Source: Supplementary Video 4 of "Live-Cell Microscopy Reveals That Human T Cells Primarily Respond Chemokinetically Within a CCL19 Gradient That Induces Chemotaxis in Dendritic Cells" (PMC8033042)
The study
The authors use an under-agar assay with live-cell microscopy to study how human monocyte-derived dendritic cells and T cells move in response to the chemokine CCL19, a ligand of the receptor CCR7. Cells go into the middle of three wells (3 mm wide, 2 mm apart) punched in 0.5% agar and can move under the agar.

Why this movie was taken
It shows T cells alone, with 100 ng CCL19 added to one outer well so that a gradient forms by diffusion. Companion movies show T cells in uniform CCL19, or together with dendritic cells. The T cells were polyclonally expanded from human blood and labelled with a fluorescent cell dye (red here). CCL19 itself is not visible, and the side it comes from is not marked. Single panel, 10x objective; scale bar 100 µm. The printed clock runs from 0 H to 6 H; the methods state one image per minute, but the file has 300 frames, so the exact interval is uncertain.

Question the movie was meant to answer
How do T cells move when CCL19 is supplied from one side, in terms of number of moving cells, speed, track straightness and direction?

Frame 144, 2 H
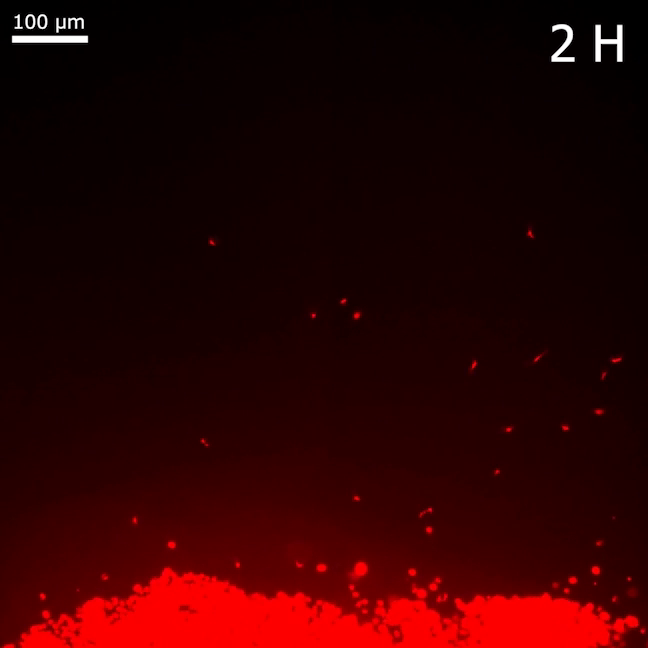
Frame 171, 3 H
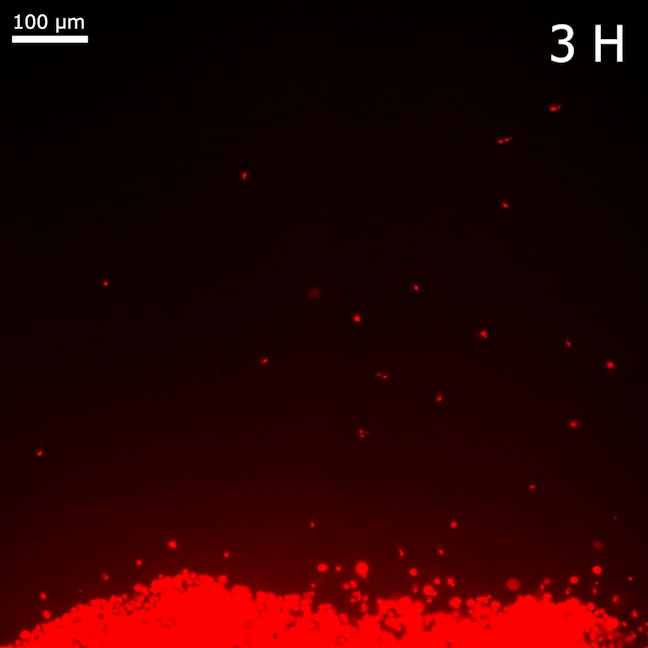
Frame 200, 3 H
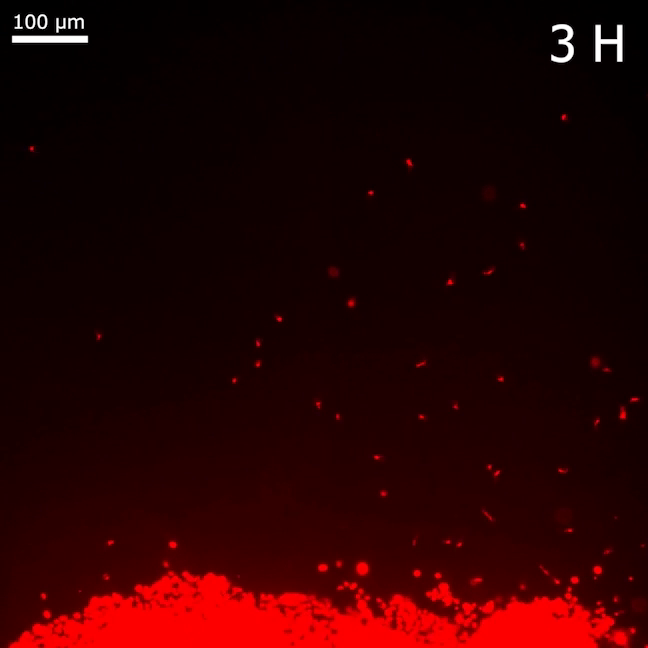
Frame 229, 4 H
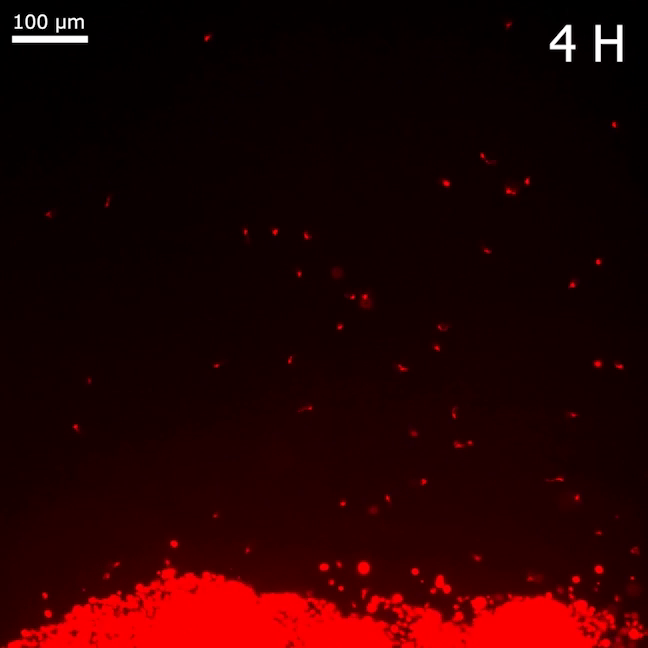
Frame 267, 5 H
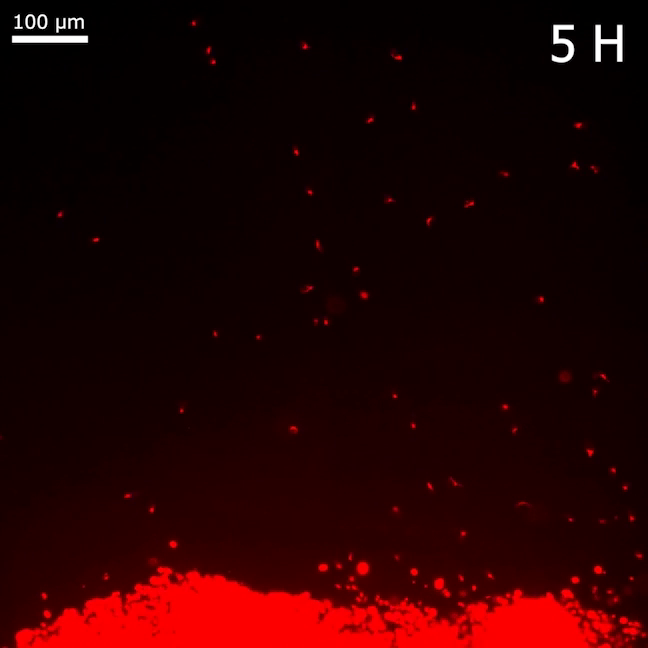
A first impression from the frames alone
Arrested T cells become larger, dimmer discs in place, as if leaving the plane into the agar. Seen: one cell far out on the crowded flank is sharp near frame 171 and slightly blurred by 180. It then widens and fades at almost the same position through about 188–223 while neighbours stay sharp. A midfield cell blurs by about frame 163 and stays near its place to about 231. A near-rim disc also widens and fades from about 120 to 144. Field-wide focus drift cannot explain this, because nearby crawlers and the large rim cells stay sharp. Inference: a widening, fading disc suggests slow vertical displacement, so some T cells may push up into the soft 0.5% agar or be trapped in a pocket. These would be lost from planar tracks and counted as stopped. Swelling, or lysis with dye spreading, is the main alternative. A few cells seem to sharpen again, which would favour movement over death, but newcomers could have replaced them.

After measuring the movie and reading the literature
A few T cells leave the filmed plane
In a test meant to film T cells sliding in a flat layer beneath a soft gel, four followed cells slowly drifted out of focus by an estimated 20 to 40 micrometres while their neighbours stayed sharp, and three of the four came at least partly back.

No z-stack, gel marker or death dye exists, so where these cells go and what moves them is untested. What can be tested is whether they leave focus as individuals, and they do.

Four cells were followed because they blur. All four turn from sharp crawlers or sharp round cells into wide dim discs while neighbours stay sharp. The clearest, on the crowded flank, grows from about 6 to 19.5 pixels across (8 to 26 µm) between frames 171 and 223. In the three cells that were measured, total light is kept, 6% higher when wide than when narrow, as expected for defocus and unlike leakage or bleaching. Two discs tested are flat-topped, like an out-of-focus spot, and crawlers overlap both without removing them.

Three of the four narrow again, one of them partly; the fourth, near the rim, drifts and fades without returning, so death cannot be excluded for it. In the companion movie with uniform CCL19 one followed T cell blurs and refocuses within about 30 frames, with a 10-15% dip in light. In the uniform co-culture movie blurred T-cell discs are common near the rim but were not tracked. A one-sided gradient is therefore not needed; whether CCL19 is needed cannot be tested.

With the stated lens, geometric blur gives maximum heights of about 38, 37 and 21 µm, and the first cell rises at about 1.2 µm/min. These are estimates. Upward is inferred from the glass below. The first reader's 'in place' is too strong: the discs drift by 15-25 pixels, some in jumps.

Climbing into soft agar and movement or carriage along a crack, seam or pocket are about equally likely. Return and independent timing favour the first; the clustering at the punched rim in the co-culture movie and the one-way drift of the fourth cell favour the second.

The source paper describes a confined plane and plots planar tracks; none of its figures or supplements mentions focus loss. Dendritic cells are known to push agarose upward, and neutrophils have been embedded in it. What is left is a modest case: reversible focus excursions of single T cells, which planar tracking could read as arrest. How often this affects the published counts was not measured.

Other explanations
Passive carriage, or crawling along a pre-existing crack, seam or fluid pocket in the gel: about 45%, not distinguishable from active entry here; rim clustering in Video 7 and drift of D favour it, different timing of A, B and C speaks only against a common gel shift. 
Flattening on the glass: about 5%; would keep light and a flat top, but 2 of 2 discs inspected are overlapped by sharp cells. Overlap in a 2D image suggests, and does not prove, different heights. 
Swelling: about 3%; flat-topped rather than dome-shaped in 2 of 2, and reversible in 3 of 4. 
Lysis or dye leakage: about 2% for A, B, C (light kept in 3 of 3). D was not measured and does not return, so death cannot be excluded for D. 
Focus drift, bleaching or compression as the main cause: under 1%. 
Replacement by a newcomer explaining refocus: possible for A at 228-236, when crawlers overlap it; unlikely for C and for the Video 5 cell, whose narrowing is gradual.

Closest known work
PMC12307229 (opened at passages): dendritic cells under 0.5% and 1% agarose lift and transiently push the gel vertically, shown by bead displacement. Same: leukocytes exerting vertical force on a soft gel. Differs: dendritic cells that migrate below the gel; the passages read describe no cell leaving the plane by tens of µm. 
PMC8589351 (opened at passages): neutrophils embedded from the start in 0.25% agarose. Same: leukocytes within agarose. Differs: neutrophils, softer gel, no entry from below. 
PMC2009520 and PMC4208374: seen only as search results, not opened; the first lists old work on leukocyte migration 'in agarose gel', the second concerns bacteria invading agarose. 
PMC8033042 (source, opened): no mention. 
Left as new: reversible focus excursions of individual human T cells in an under-agar assay. Eight title-and-abstract searches cannot rule out mention inside other papers.

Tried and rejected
A free Gaussian fit lost A behind crawlers after frame 214; a threshold of 7 lost it after 216 and wrong start points failed for B and C; a check replaces these. C's apparent rise in total light (slope 0.68) and its 32 µm height came from touching crawlers: on clean frames slope 0.13 and 21 µm. B's 42 µm likewise became 37 µm. 
Measurements against exact conservation: totals are 6% higher when wide in 3 of 3 cells; A dips to about 4560 at frame 219; the Video 5 cell falls by roughly 10-15% while wide and recovers. 
The automatic disc count includes sharp round or merged cells and misses faint discs, so no rate or treatment comparison is claimed.

